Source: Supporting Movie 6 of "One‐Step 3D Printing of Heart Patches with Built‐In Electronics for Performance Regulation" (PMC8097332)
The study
The authors 3D print cardiac patches in one step from three inks: cardiac cells in a hydrogel made from decellularized pig omentum, a conducting graphite-PDMS paste, and an insulating PDMS layer. The electrodes are printed in a serpentine shape inside the cell-containing gel. The authors test the materials and the cells in these patches.

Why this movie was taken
Movies 5-7 are cited together for patches made with cardiomyocytes derived from human induced pluripotent stem cells; other patches used neonatal rat cardiac cells. The appearance fits calcium imaging with fluo-4 (green, brighter when calcium rises) on an inverted fluorescence microscope. The file has only a number as caption, so cell source and dye are inferred, and it is not stated whether electrical stimulation was applied. Single panel. Calcium movies were acquired at 100 frames per second; the playback rate of this file is not known. A white scale bar is shown, length not given. No clock.

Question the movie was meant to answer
Does the green signal in the printed patch change over time, and if so where and with what pattern?

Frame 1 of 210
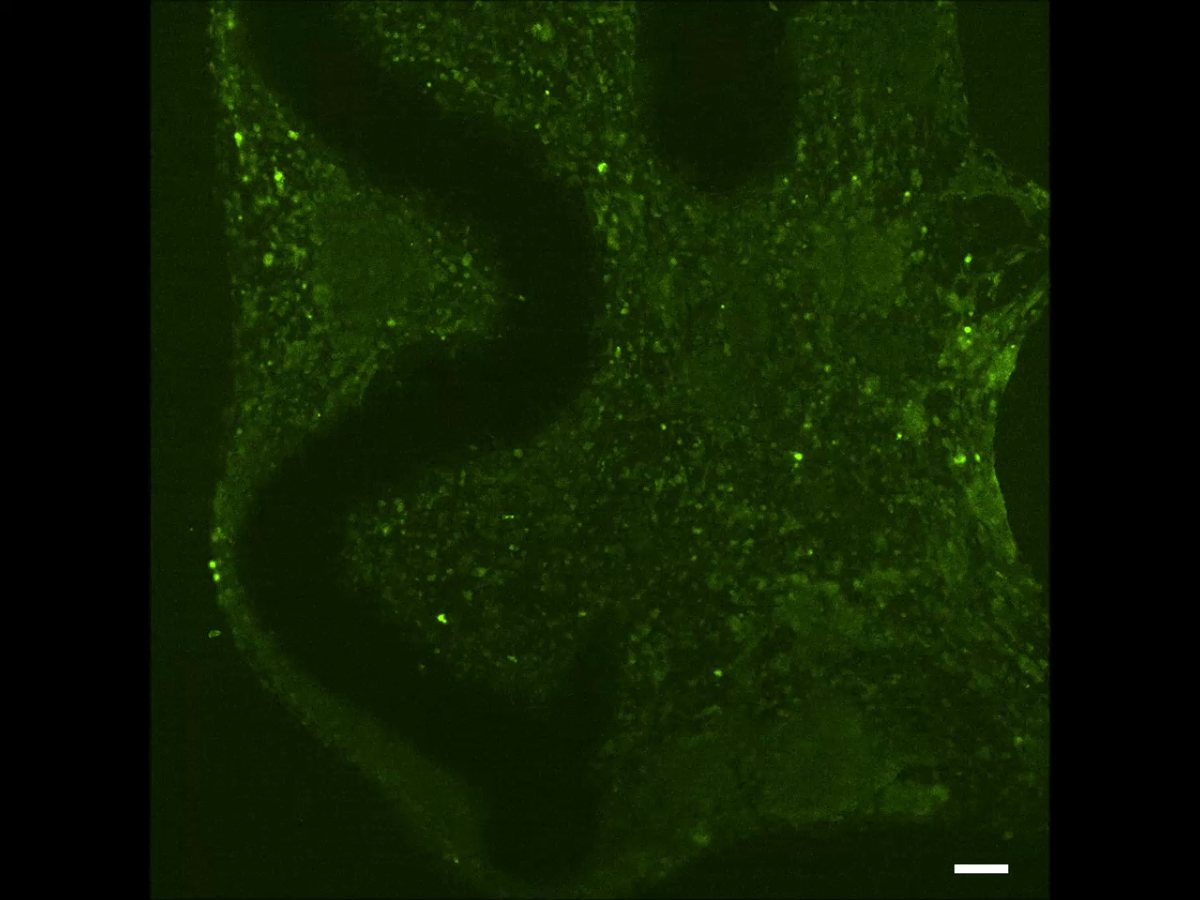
This is a slab of engineered heart tissue, with cardiac cells (probably human iPSC-derived cardiomyocytes) embedded in an omentum-matrix gel around a printed electrode. The electrode is most likely the dark serpentine band, since opaque graphite-PDMS contains no cells and blocks fluorescence from any above it. In working cardiomyocytes, an action potential opens L-type calcium channels, and the entering calcium triggers further release from the sarcoplasmic reticulum. Cytosolic calcium then activates the myofilaments until SERCA and the sodium-calcium exchanger remove it. Gap junctions pass the depolarization on, so a coupled tissue should brighten as a wave or almost in unison, whereas isolated cells would flicker independently. The movie tests which of these occurs, and whether the electrode interrupts the spread.

Most of the tissue now gives a low, uneven signal, consistent with cells resting between beats, though one frame cannot establish a baseline. Rounded cells lie scattered through the gel, while along the concave free edge they form a brighter, denser band with elongated profiles, probably because tension there aligns and compacts them. That brightness could reflect thickness or dye loading as much as calcium. The few intense spots may be calcium-overloaded, dying cells; if so, they should stay bright throughout.

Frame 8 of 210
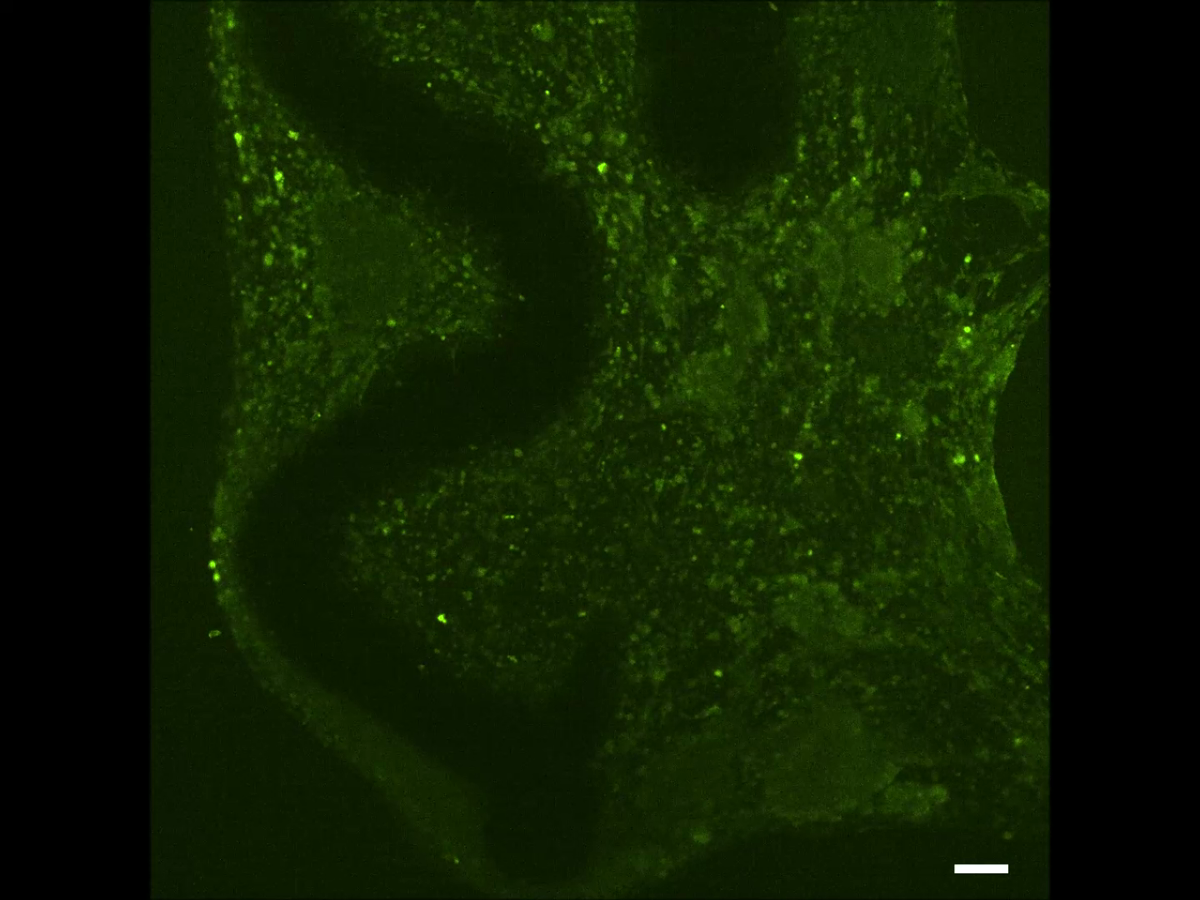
A calcium transient is starting in the tissue between the electrode and the concave free edge, and it looks staggered rather than simultaneous. The cell cluster below the blunt end of the upper electrode segment brightens first. Two broad patches closer to the serpentine bend follow a few frames later, along with many small cells around them, while the lower half of the patch barely changes. This order fits excitation passing from cell to cell through gap junctions, each newly depolarized group releasing its stored calcium, though neighbouring groups with different delays could look similar.

Meanwhile the band along the free edge dims, so part of its earlier brightness was raised calcium, and the first frame was not uniformly at rest as I suggested. Those cells are probably already clearing calcium after firing earlier, perhaps as the source of this wave, but its origin was not captured. The intense spots stay bright, as expected for overloaded or heavily dye-loaded cells.

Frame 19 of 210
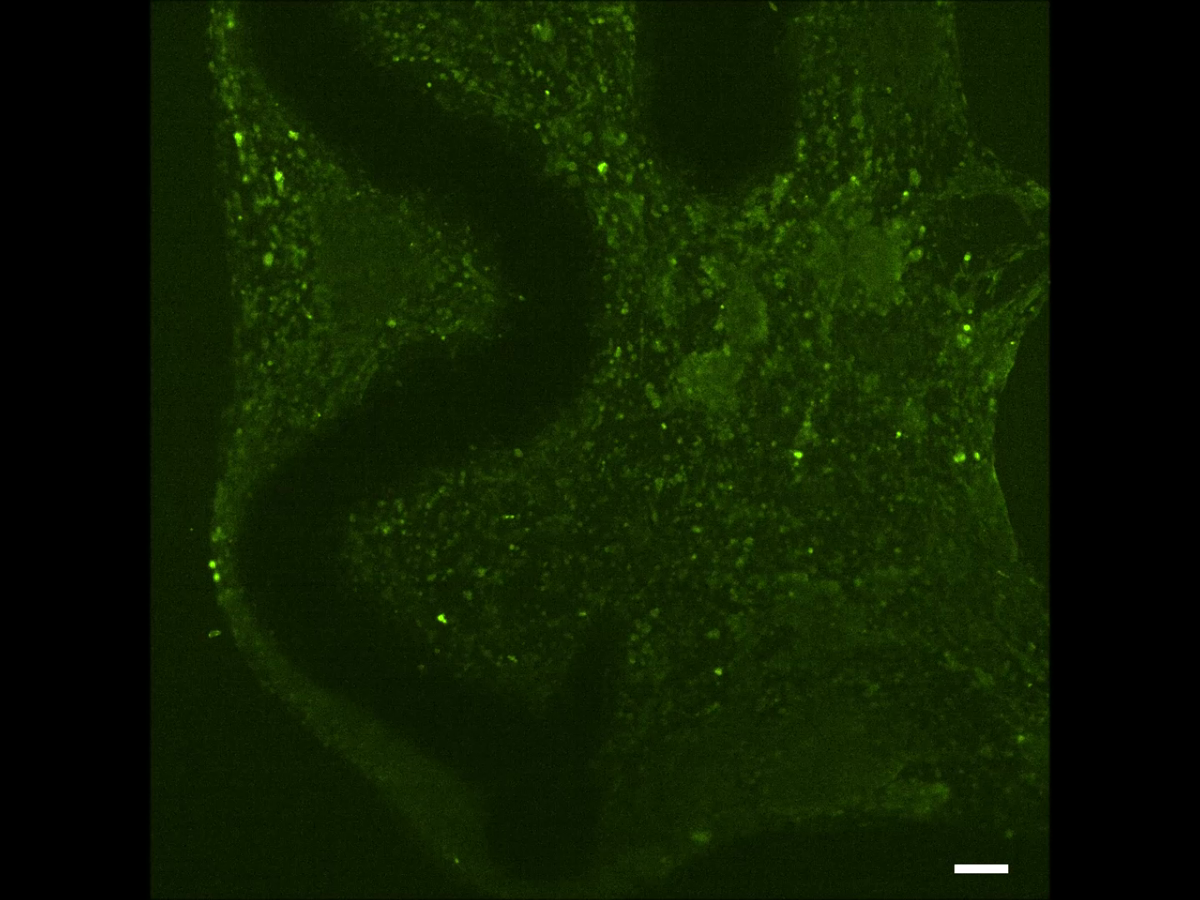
Different parts of the tissue are now in opposite phases of the calcium cycle. The clusters in the lower part of the patch and the cells along the concave free edge are clearing calcium, probably through SERCA and the sodium-calcium exchanger, until the lower clusters nearly merge with their surroundings. Meanwhile the two central patches and the cluster below the upper electrode segment fill to a peak near frames 15 to 17. The patches gain about half their signal within three frames of starting, then climb more slowly for about ten more, so a quick release is followed by a slower build-up. In human iPSC-derived cardiomyocytes generally, missing t-tubules make calcium release inefficient (PMC10060306), which could contribute. Cells beside the serpentine bend peak sooner, near frame 11, and are already falling.

This corrects my reading of the lower half as inactive: its clusters already held raised calcium and had probably fired earlier. Excitation may therefore have travelled from the lower tissue and free edge toward the electrode, but separate groups beating out of phase remain possible. Beyond the serpentine, the tissue only dims slowly, probably the tail of a beat before the movie began. The intense spots persist, so they do not follow this cycle.

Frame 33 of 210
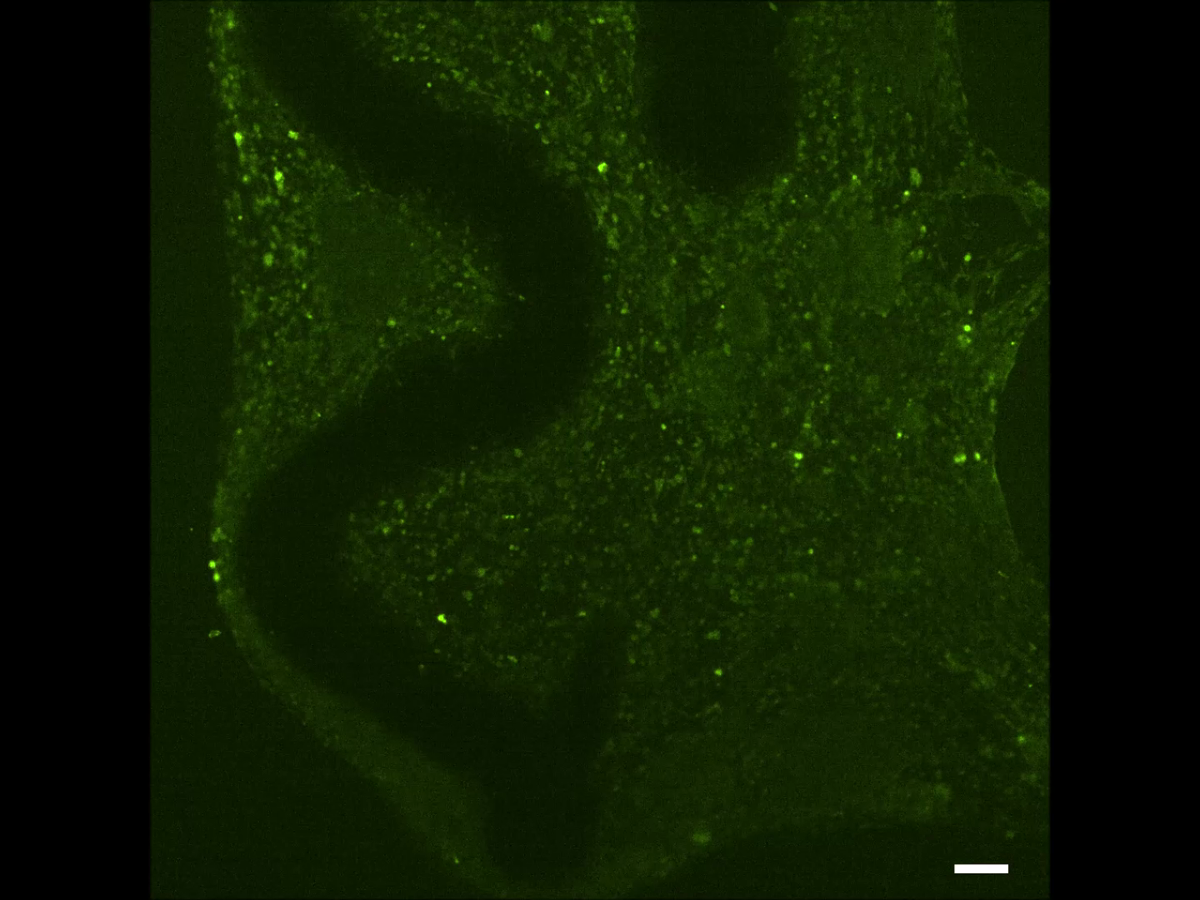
The tissue between the electrode and the concave free edge is now relaxing, as its cells clear the calcium released in the last transient. The broad patches near the serpentine bend and below the upper electrode segment fade over most of the interval, together with many of the small cells around them. By the end the bend patch has almost merged with its surroundings, while the upper one remains faintly visible, perhaps because it is thicker or holds more dye. The decline is smooth and slower than the first half of the rise, as expected if SERCA and the sodium-calcium exchanger are removing calcium after release has stopped.

The main lower clusters and the free edge do not fire again, so the imaged tissue reaches a mostly shared quiet phase, a better resting baseline than the first frame. The rest is brief: near frames 29 to 31 a small strand of cells below the free edge, a few cells in the gap between the bend and the upper electrode segment, and the side of the lower-margin tissue nearest the electrode start to brighten. These small, separate starts suggest more than one trigger. Beyond the serpentine there is no new transient, and the intense spots persist.

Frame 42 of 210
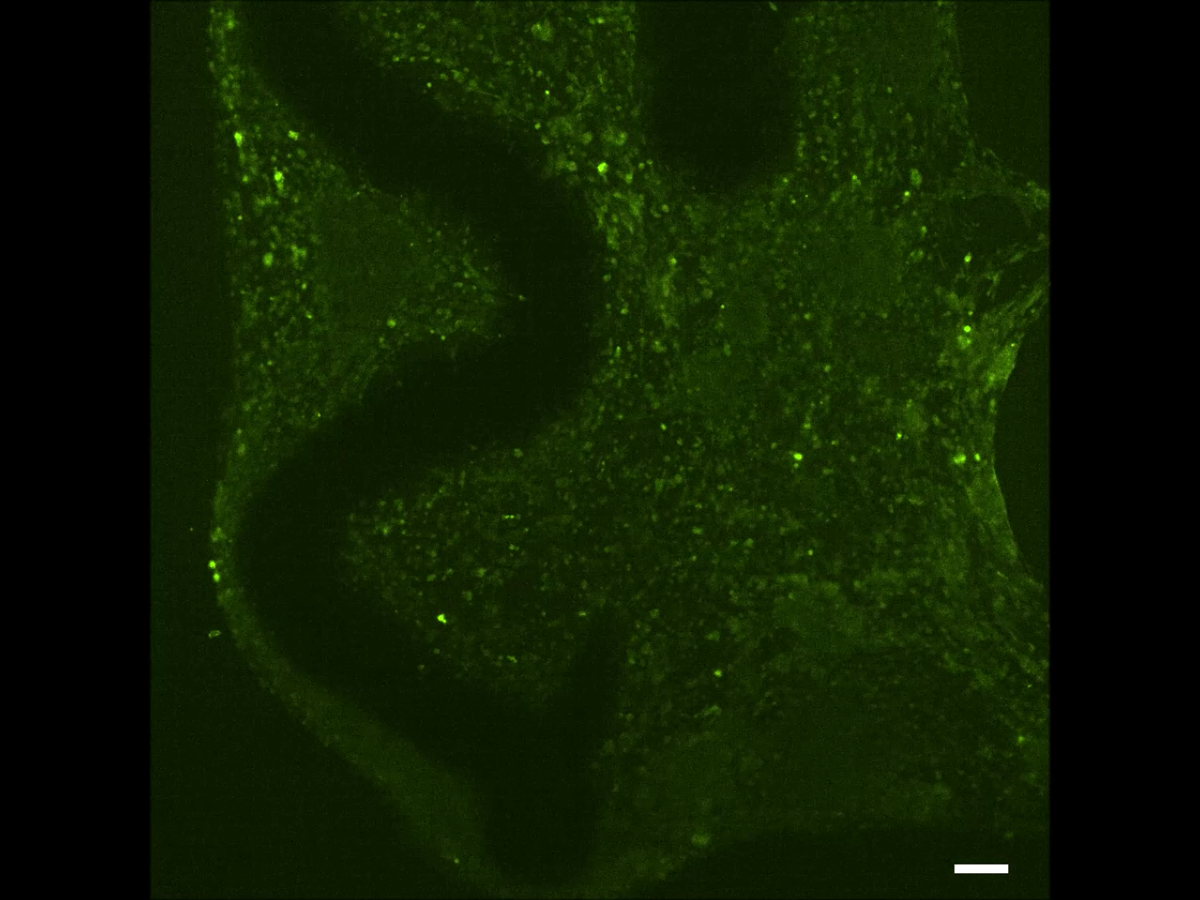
A new beat is spreading through the cells along the concave free edge. The small strand below the edge began first; calcium then rises in the edge's lower part at about frame 34 and its upper part at about frame 36, as expected when depolarization passes along gap-junction-coupled cells and triggers release from the sarcoplasmic reticulum. The main lower cluster follows near frame 38 and a small cluster just inside the edge near frame 40, consistent with excitation spreading inward. The broad central patches that fired late in the previous beat stay low. This repeats the edge-before-centre order I inferred earlier, provided those patches fire next.

One front from the edge does not explain everything. Cells in the gap between the serpentine bend and the upper electrode segment, a few of which began near frame 31, lead a second spread down to the bend by frame 36 and up along the electrode by frame 38, with quiet tissue separating them from the edge. The tissue near the lower margin and next to the electrode also fills. These groups may hold further pacemakers or receive excitation from outside the focal plane. Beyond the serpentine, cells still show no clear transient.

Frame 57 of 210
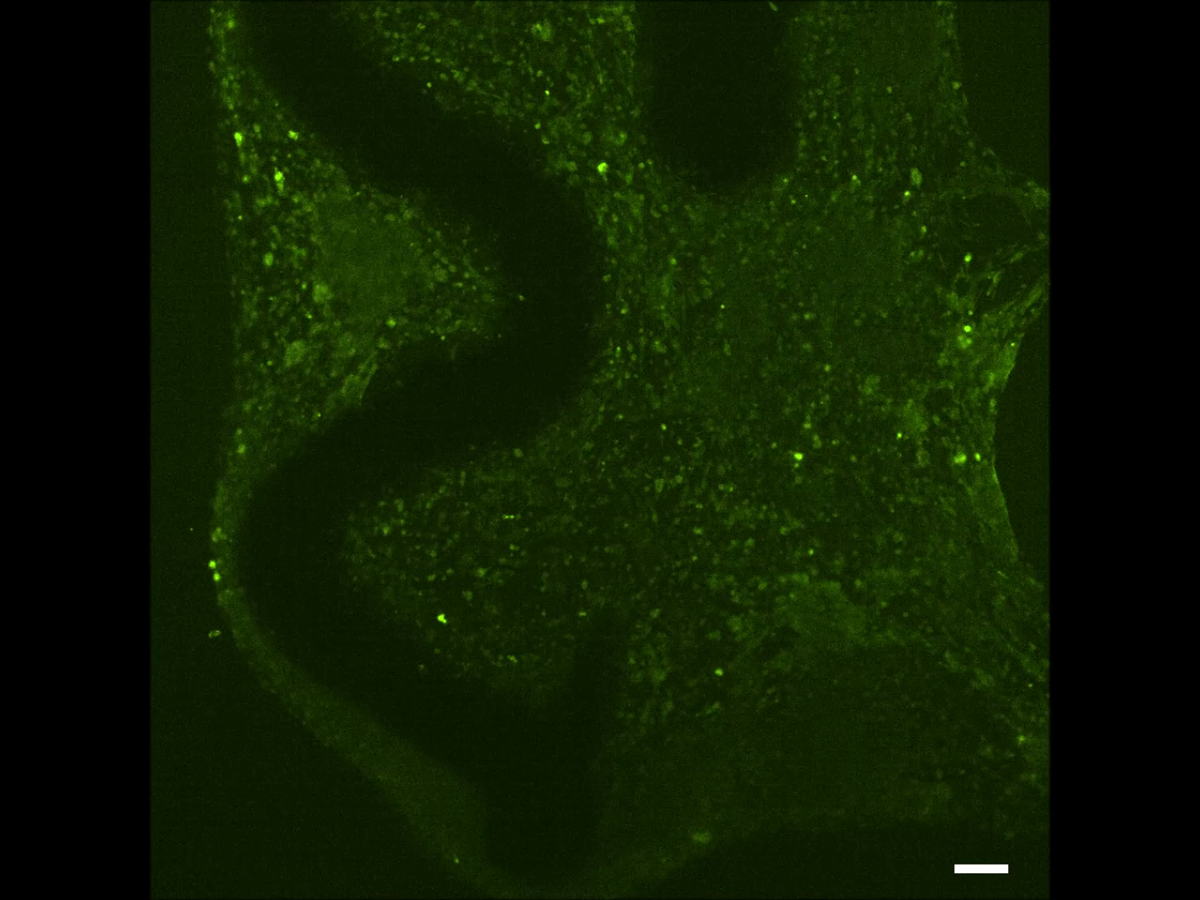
The tissue beyond the serpentine now fires the first calcium transient that begins within the movie, so its earlier quiet was a long rest between beats rather than a lack of working cells. The broad patch enclosed by the bend starts first, at about frame 51, and the elongated cells along the lower limb of the bend and nearby clusters follow about one frame later. This tight outward order suggests strong local coupling. Across the electrode, the cells beside the bend are already clearing calcium. The delay could mean that excitation took a slow detour around or above the electrode, or that this pocket has its own pacemaker; one beat cannot decide.

The free edge and lower clusters pass their peak and begin a slow fade. The strand below the edge fires again near frame 52, but the edge, still full of calcium, does not answer; its membrane may still be refractory. The central patches, which I expected to fire next, show no transient. That weakens my edge-to-centre sequence and favours several loosely coupled groups, or conduction that sometimes fails before reaching the centre.

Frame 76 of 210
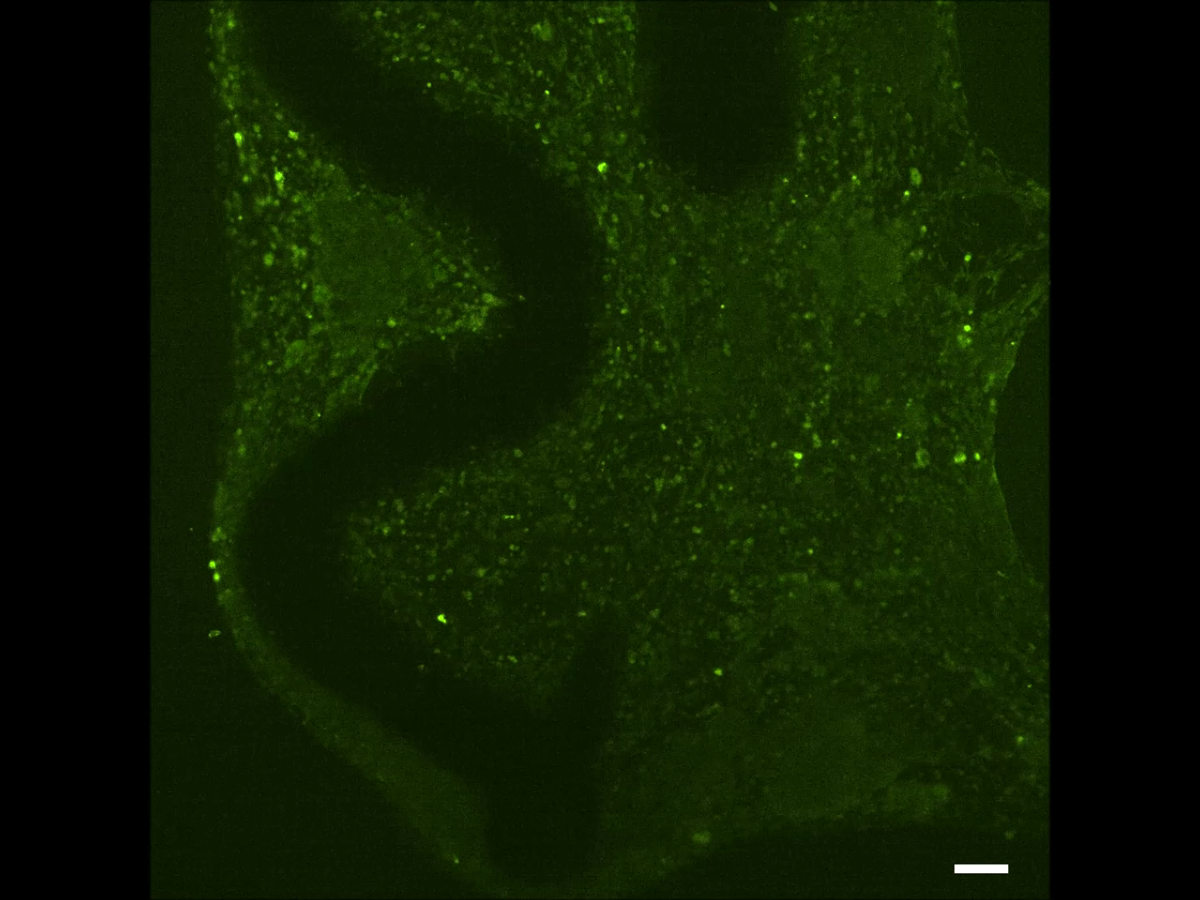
The free edge and lower clusters finish clearing their calcium and sink toward baseline, while other groups start to fire, so the patch is still not beating as one unit. A wide sheet near the lower margin brightens first, at about frame 72; it was raised when the movie opened but sat out the edge's last beat. The broad cluster between the upper electrode segment and the free edge follows near frame 75, and the lower cluster between them near frame 76. The upper cluster led the rise I described at frame 8. Then, the free edge was still full of calcium; now it has nearly relaxed. This changed lag argues against a fixed edge-to-centre wave and favours weakly coupled groups with their own pacemakers, although slow or intermittent conduction could also vary the delay. A few cells in the gap beside the bend fire near frame 63 without recruiting their neighbours, so local spread can fail.

Beyond the serpentine, the enclosed patch passes its peak and fades slowly, while cells at the tip of the pocket, against the bend, brighten near frame 64 and stay bright. Even this small pocket is therefore staggered, possibly because excitation creeps through sparse contacts, or because the tip cells fire on their own.

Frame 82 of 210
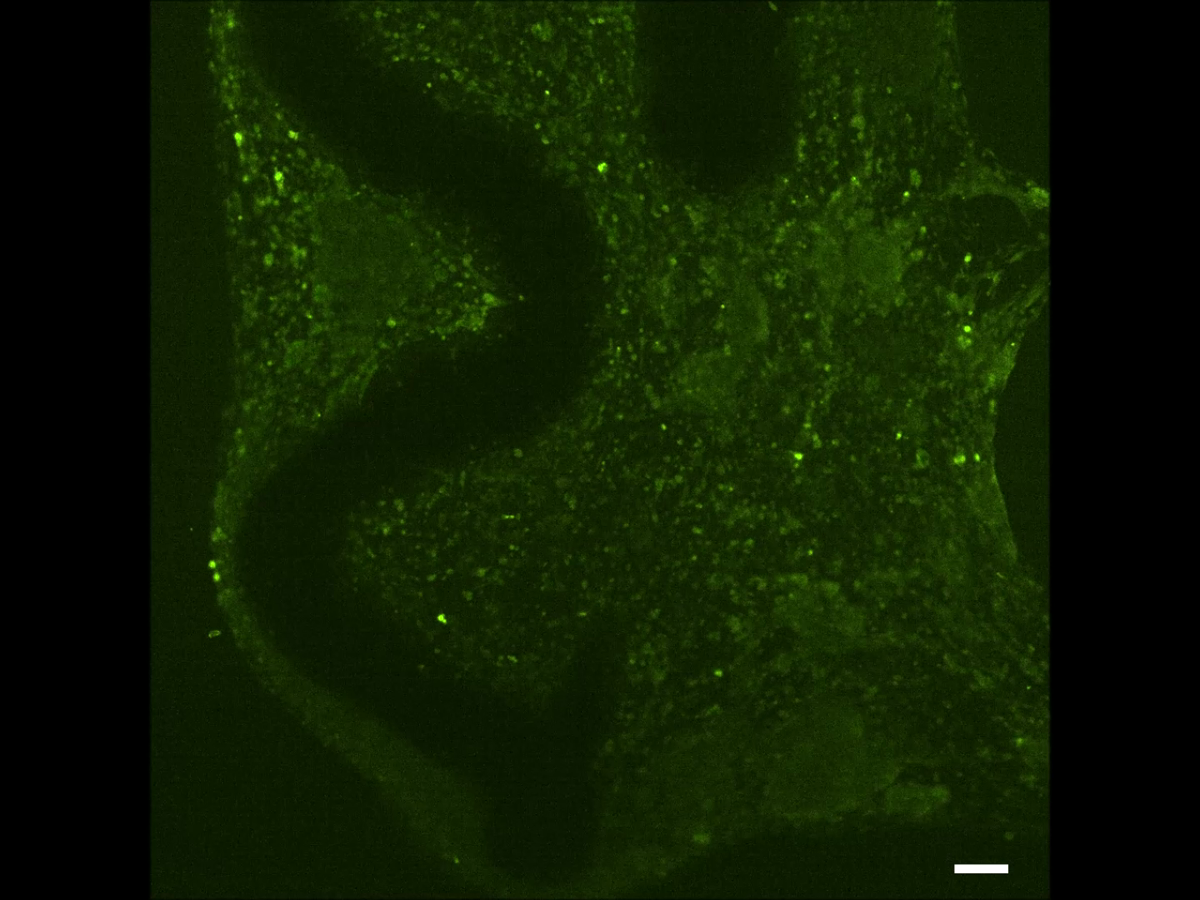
The central tissue now fires ahead of the free edge, reversing the order I first proposed. The cluster below the upper electrode segment keeps filling with calcium, then two broad patches nearer the serpentine bend rise near frames 79 and 80. Toward the end the concave free edge brightens again, its lower part first and its upper part by frame 81, along with the strand of cells at its upper corner. The cluster-then-patches order repeats the one at frame 8, so these groups are probably coupled, with the cluster near the source.

The edge has now fired about 45 frames after its last rise, whereas the central patches took about 75 and skipped a beat. An edge pacemaker with intermittent block could explain that skip, but not the centre now leading, so at least two pacemaker regions seem likely. The edge's own trigger is ambiguous this time: the strand below it fired near frame 76, as it did before the last edge beat, but excitation from the lower-margin sheet and lower cluster could also have reached the edge. Beyond the serpentine, the enclosed patch continues its slow decline, still out of step.

